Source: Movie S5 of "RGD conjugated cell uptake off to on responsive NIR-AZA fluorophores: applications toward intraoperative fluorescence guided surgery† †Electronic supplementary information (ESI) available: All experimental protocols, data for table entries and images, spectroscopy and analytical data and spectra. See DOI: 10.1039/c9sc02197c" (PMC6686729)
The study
The authors make near-infrared dyes (NIR-AZA) attached to tumour-targeting groups, measure how their emission depends on pH, and image them in live cultured cells and in mice carrying tumours. An always-on dye serves as the control.

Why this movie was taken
It is part of the live-cell tests of compound 2, a dye linked to a cyclic RGD peptide that recognises integrins. The cells are MDA-MB 231, a human metastatic breast cancer line that expresses such integrins, kept at 37 °C and 5% CO2 on a widefield microscope and treated with 2 (1–5 µM in these experiments; 5 µM in the matching figure). Single panel, greyscale: near-infrared fluorescence of the dye, which in solution is weak near neutral pH and much brighter in acid. No other marker is shown. The printed clock runs from 0 to 2 h over 241 frames, so about 30 s apart. Scale bar 20 µm.

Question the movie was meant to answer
Does fluorescence from the dye change over two hours with the cells, and if so when and where?

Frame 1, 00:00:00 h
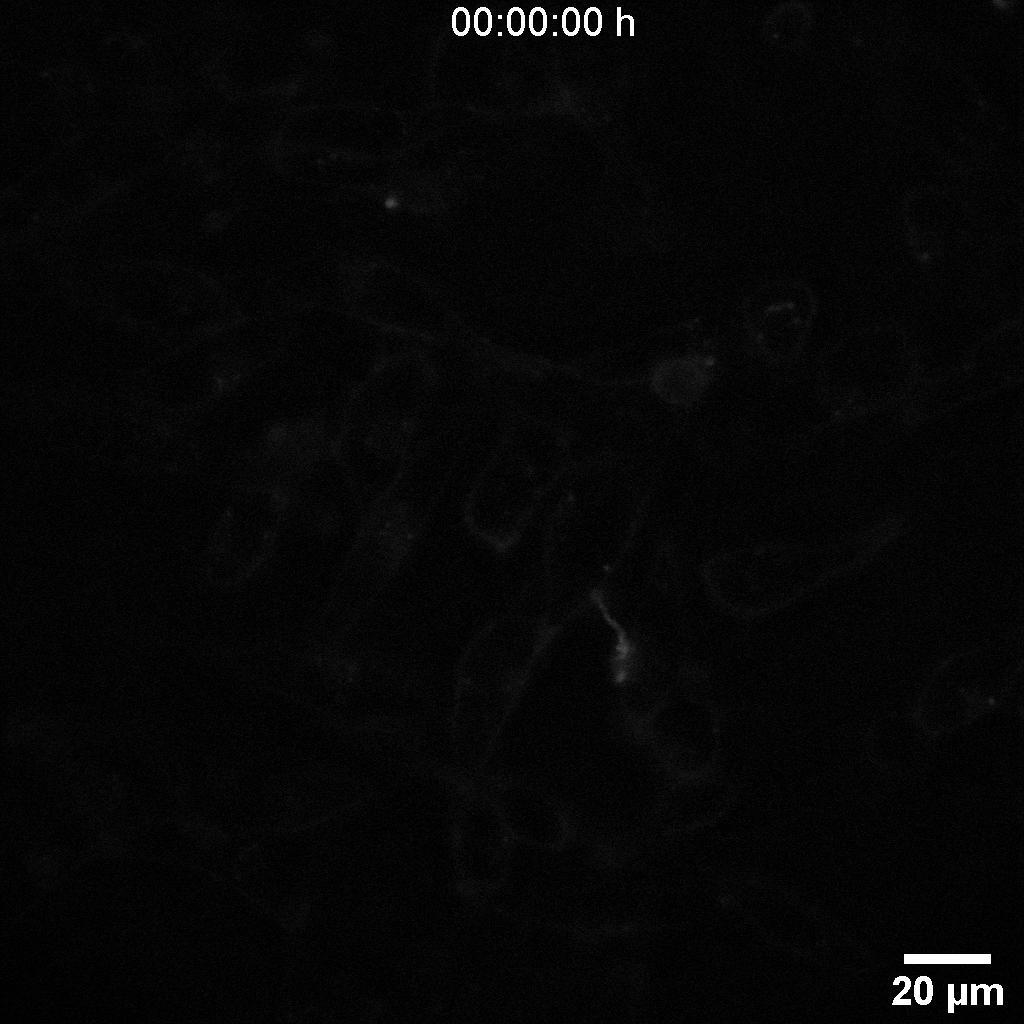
These MDA-MB 231 cells are spread, elongated breast cancer cells whose surface integrins, αvβ3 among them, hold RGD motifs in the matrix. Cells continually internalise integrins, recycling many to the surface and sending some onward through early endosomes (about pH 6) and late endosomes to lysosomes (about pH 4.5–5). Compound 2 carries a cyclic RGD peptide, so it should bind these receptors and travel with them. Because its dye is weak near neutral pH and bright in acid, its signal reports both where the probe is and how acidic that place is. The experiment asks whether cells carry it from the neutral surface into acidic compartments, and how quickly.

At time zero most of the probe seen is at the cell surface and barely emitting: only strong brightening reveals thin outlines around cells, with largely dark interiors. That fits binding to surface integrins, though the dye could also be sitting in the membrane nonspecifically; this frame cannot separate the two. A few cells already hold small bright spots, perhaps the first endosomes. One small, compact body and a bulb-ended strand are far brighter than their neighbours; these are probably dying cells or cell fragments that take up or adsorb dye, rather than typical uptake.

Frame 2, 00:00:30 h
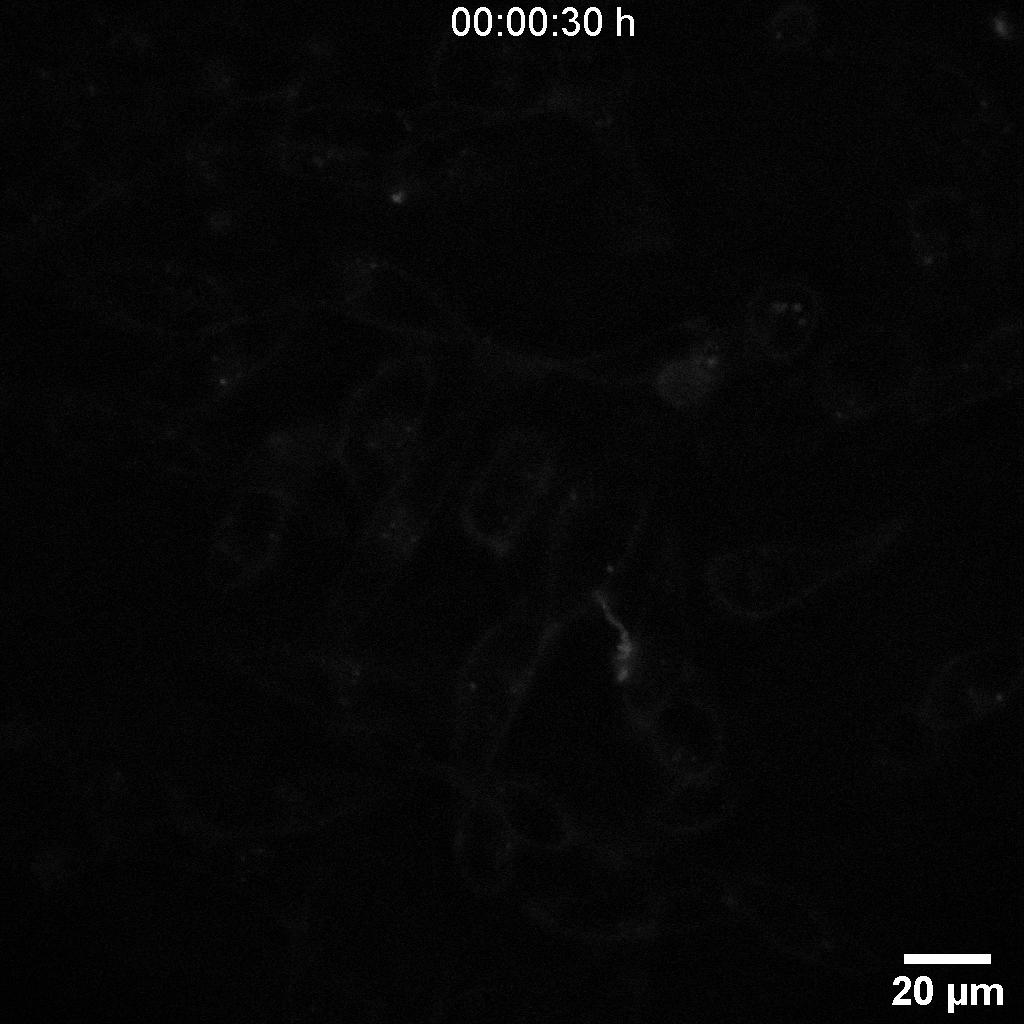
Within thirty seconds the cells still show most of their probe as faint surface outlines around dark interiors, but the first internal gain is already under way. Cell-associated signal rises slightly, and the number of detectable spots grows by about a third, spread over many cells. Binding and the first steps of endocytosis can occur within a minute or so in other cells, whereas delivery to lysosomes usually takes many minutes. These earliest spots are therefore probably early endosomes, or uptake begun before recording, rather than lysosomes.

The few bright interior structures also rearrange. In the rounded cell near the compact bright body, a short streak has given way to separate spots. These are probably probe-containing vesicles moving along the cytoskeleton, although a small focus shift or a tubule breaking up could look the same. The compact body and the strand remain among the brightest objects, without clear gain, so they still look like exceptions.

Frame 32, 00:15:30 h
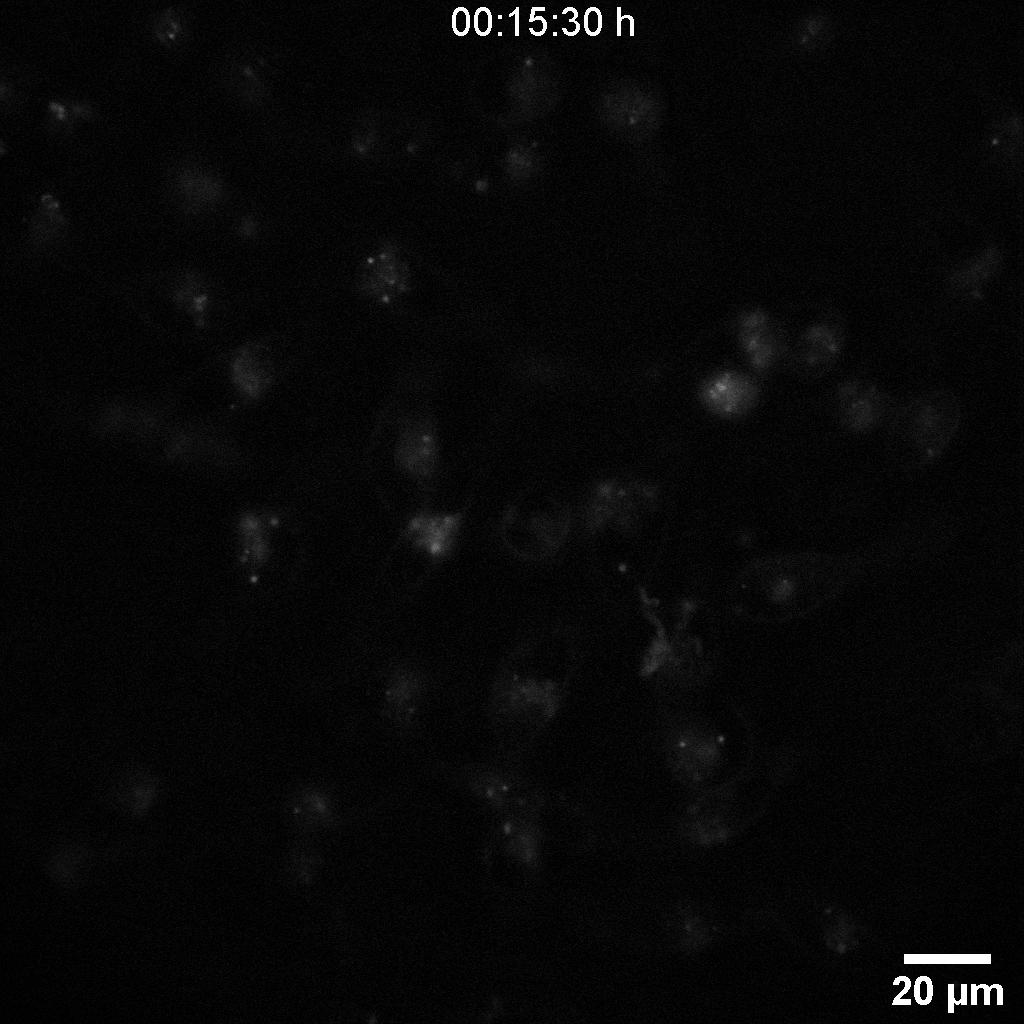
Most cells have now moved probe into internal vesicles, probably endosomes that are acidifying and maturing. Detectable spots roughly double within the first three minutes; the cells then brighten more gradually and gather the spots into a hazy cluster on one side, often beside a dark oval that is probably the nucleus. In other cells, dynein carries maturing endosomes along microtubules toward the centrosome, which would explain this gathering.

Several cells also contract. A ringed central cell shortens from about 30 to 17 µm within ten minutes, and long processes between cells disappear. RGD competing for matrix-bound integrins might loosen adhesion, but a changing focal plane could contribute. Surface outlines fade meanwhile, which fits internalisation, retraction or defocus. Brightening could reflect more probe per vesicle, lower pH or both; one channel cannot separate them, nor prove integrin-driven entry.

The compact body brightens and gains internal spots, so it may be a rounded cell taking up probe rather than a dying one. The strand instead fades by about a third, so it behaves like surface-stained material, not an acidifying compartment.

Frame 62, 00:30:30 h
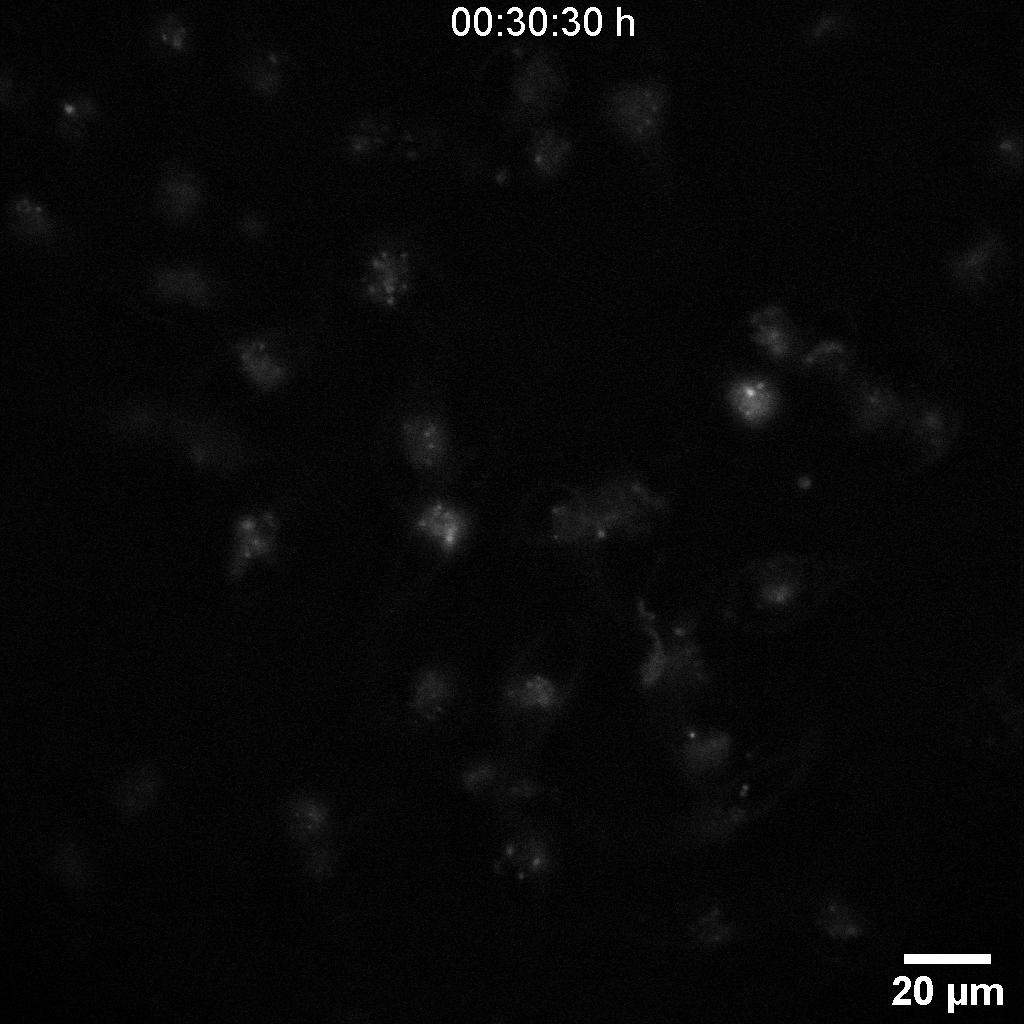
The cells keep accumulating activated probe, more slowly than at first: cell-associated signal rises by about a third over these 15 minutes. In several of them, vesicles gather into tighter, brighter clusters, consistent with endosomes fusing, acidifying or receiving more probe. One slow delivery can be followed: a lone spot below two central neighbours, the ringed cell and the one beside it, drifts about 9 µm to the edge of their vesicles. Dynein can carry a vesicle that far in seconds, so this is probably intermittent transport with long pauses, or carriage by a moving cell margin.

The ringed cell's outline fades within about five minutes and its interior becomes granular, which supports surface-to-vesicle transfer, although the cell may also have moved or changed focus. By about 25 minutes its vesicles meet those of its neighbour and the two look like one broad patch, probably through contact or overlap. The compact cell shifts about 6 µm, brightens by about 30% and keeps its bright spots, further favouring a living cell. Other cells stay dim, so loading is uneven, and the strand still does not gain.

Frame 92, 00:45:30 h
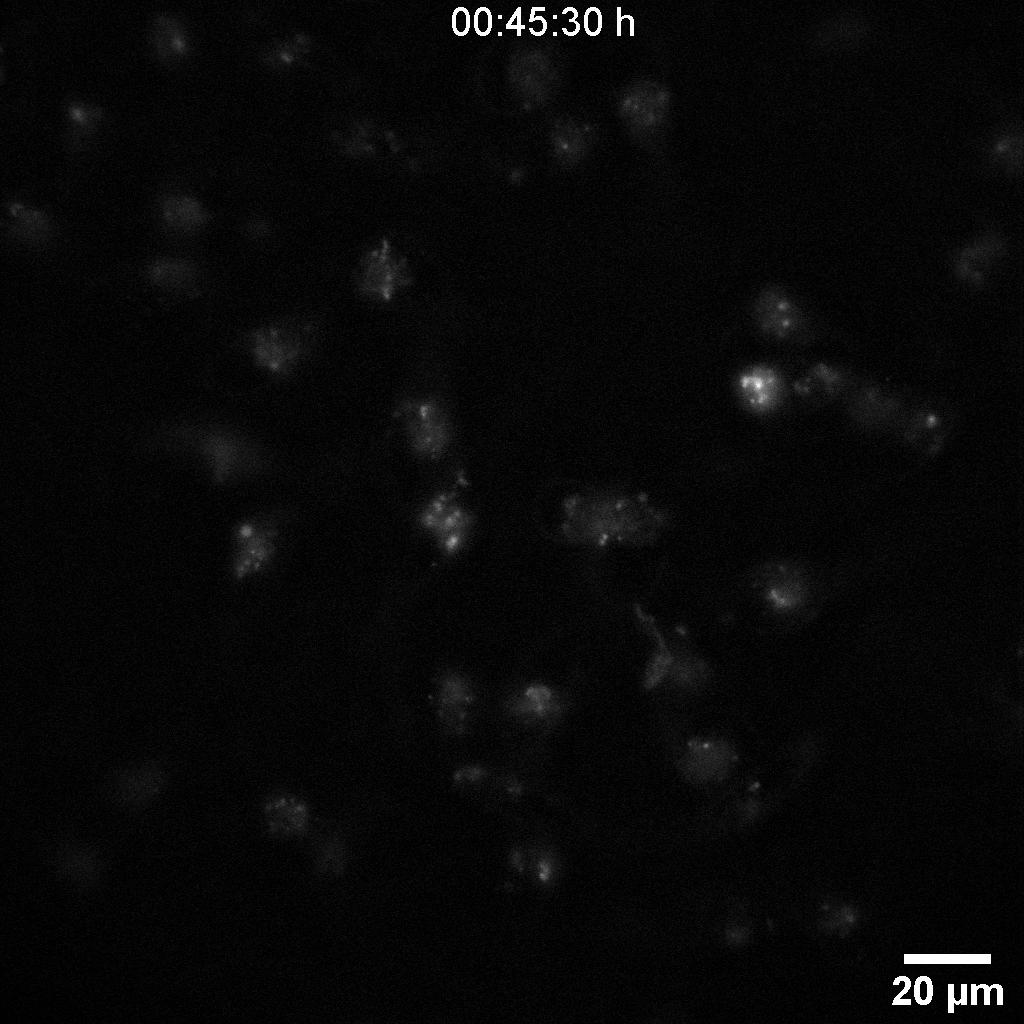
The cells still gain signal at a steady rate, about 30% over this interval, while sorting internalised probe into brighter and more distinct compartments, probably late endosomes or lysosomes formed as vesicles fuse and acidify. In the brighter, lower cell of a stacked central pair, beside the broad patch, a hazy cluster gradually resolves into separate bright bodies, and the compact cell gains several intense ones. The cell above the compact one shows two or three prominent spots from early in the interval. Sharper focus could contribute, but these cells change at different times. The medium stays dark, as expected if free probe there is scarce or quenched near neutral pH.

Transport is not only inward: by about 38 minutes small spots lie outside the brighter cell's cluster, toward its partner above, and they remain there. They are probably vesicles in a thin protrusion, perhaps carried outward by kinesin, though transfer between cells is not shown. Another cell ends with its spots in a line, suggesting a microtubule track or a tubular endosome. Several cells shift about 5 µm, consistent with slow migration, while some dim cells and the strand gain little.

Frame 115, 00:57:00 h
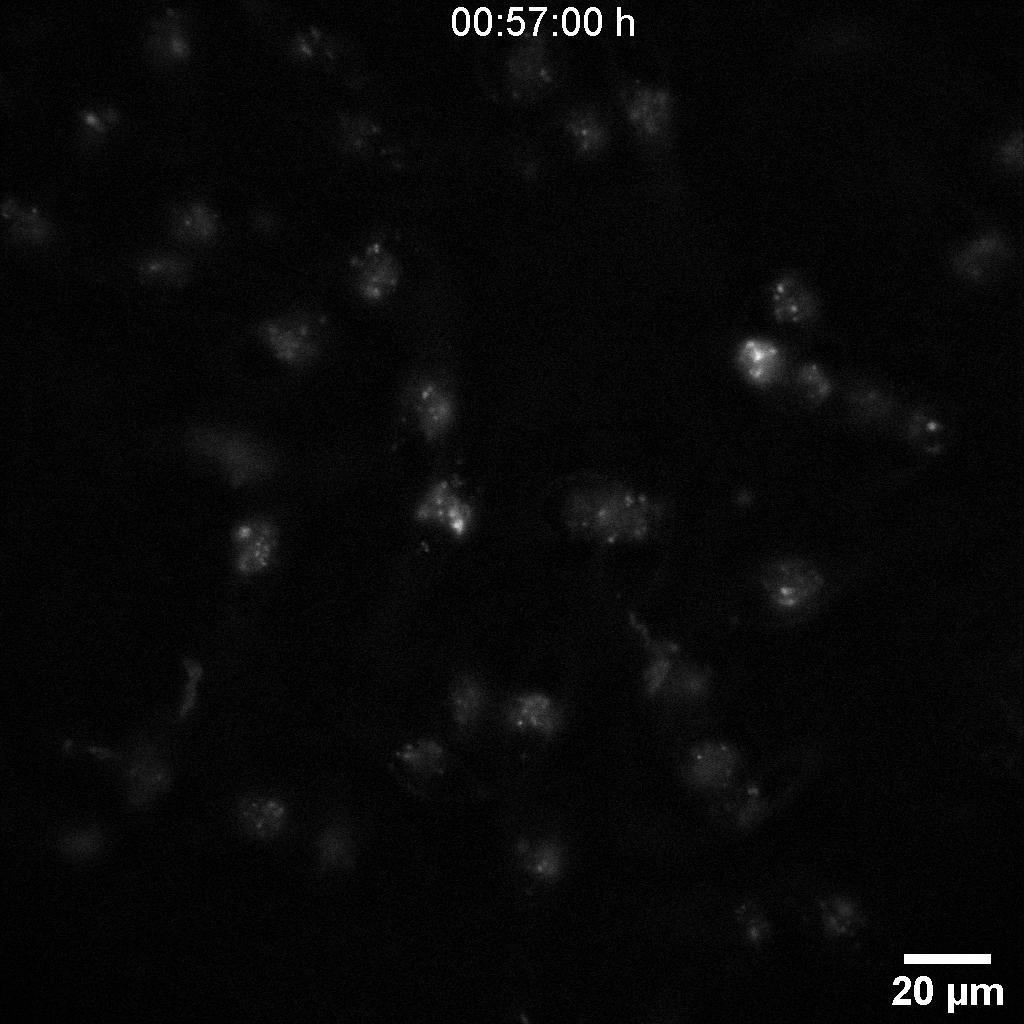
The cells keep adding activated probe, with total signal up by nearly a fifth in under 12 minutes, while rearranging what they already hold. Loading is now uneven in time as well as between cells: the compact cell holds nearly steady while shifting about 6 µm, so its uptake may be nearing a balance with recycling, yet the cell lower right of the broad patch brightens by about a quarter. Vesicles remain dynamic: the line of spots in one cell breaks into separate bodies, favouring vesicles lined up on a track or a tubule dividing over a stable tubular endosome.

Vesicle positions also follow cell shape. Near the lower central cells, one cell's scattered patches draw into a compact cluster about 11 µm away, consistent with migration and withdrawal of a spread edge.

A new dye-bearing strand travels about 35 µm in four minutes, slowing as it goes. That is too fast for typical crawling of these cells, so it is probably a loose fragment drifting in the medium. Another appears later beside a dim cell; whether it is attached is unclear. The original strand stays in place without gaining, possibly similar material stuck down.

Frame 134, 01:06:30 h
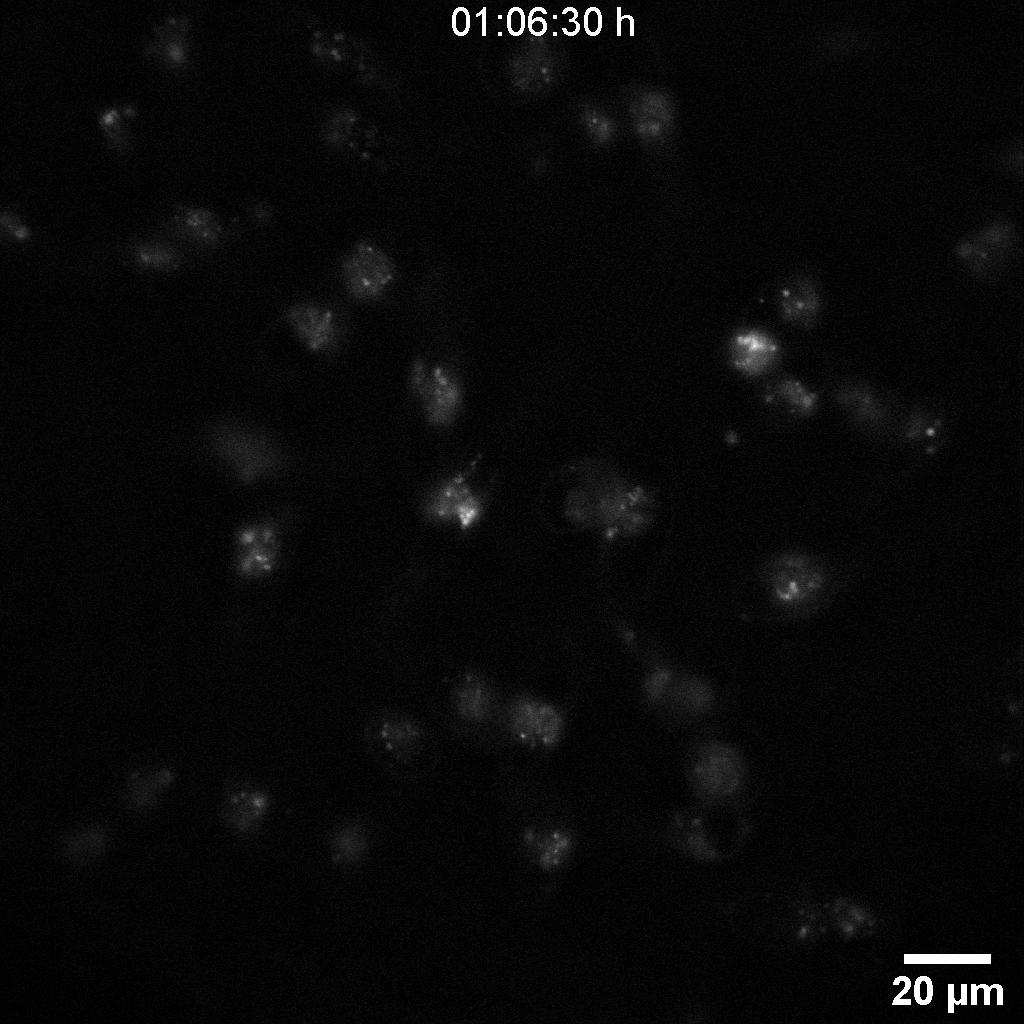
Most cells continue a slow gain, with total signal up about 9%, while repositioning the compartments that hold the probe. The compact cell is an exception and stays level, so loading has not stopped across the field but has slowed in at least one early, heavily loaded cell. The brighter cell of the central pair gains about 12% and develops a row of small vesicles reaching about 10 µm outward, while the small spots on its opposite side dwindle and are gone by the end. That fits vesicles entering a narrow extension as a trailing edge withdraws, though focus could hide spots.

In the broad central patch formed by two neighbours, bright vesicles gather on one side over several minutes, leaving a smoother dim region inside its own rounded outline. That region is probably the formerly ringed cell, so two cells still overlap here. Another cell curls around a rounded, probe-excluding space about 8 µm wide, perhaps a vacuole, nucleus or enclosed gap.

Of the two newly arrived strands near the dim cell, one vanishes by 62 minutes and the other drifts out of view by 65, which favours loose debris. The original strand, near the broad patch, is still in place but fainter.

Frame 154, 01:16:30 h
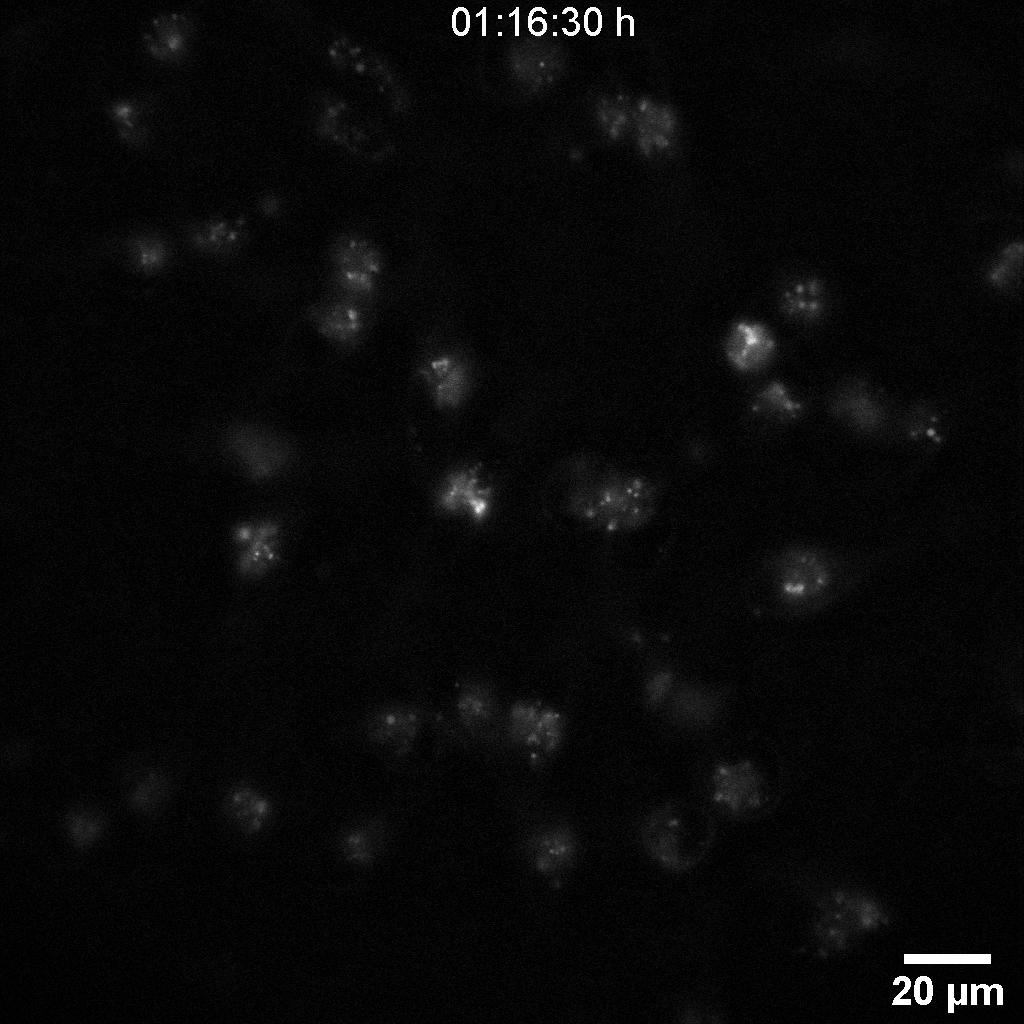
The cells again gain signal slowly, by about 10% in total, while redistributing probe among existing acidic compartments. Because the medium stays equally dark, the rise belongs to the cells and fits continued uptake or acidification. The brighter cell of the central pair draws its outward row of vesicles back within about five minutes, so that extension was short-lived. In the broad central patch, spots reappear across the smoother region from about 70 minutes. This could be outward kinesin transport, or vesicles returning to focus in or above the dimmer cell.

Elsewhere, some compartments combine, as in the cell lower right of the broad patch, where separate bodies join into a short bar. This suggests docking or fusion of late endosomes and lysosomes, though resolution cannot separate the two. One previously smooth cell turns granular, so late sorting may continue in slower cells, unless focus changed.

The cell around the probe-excluding space shifts about 9 µm and carries the space with it, making the enclosed gap I suggested less likely than a nucleus or vacuole. Two upper-left neighbours also move closer together, consistent with continued migration.

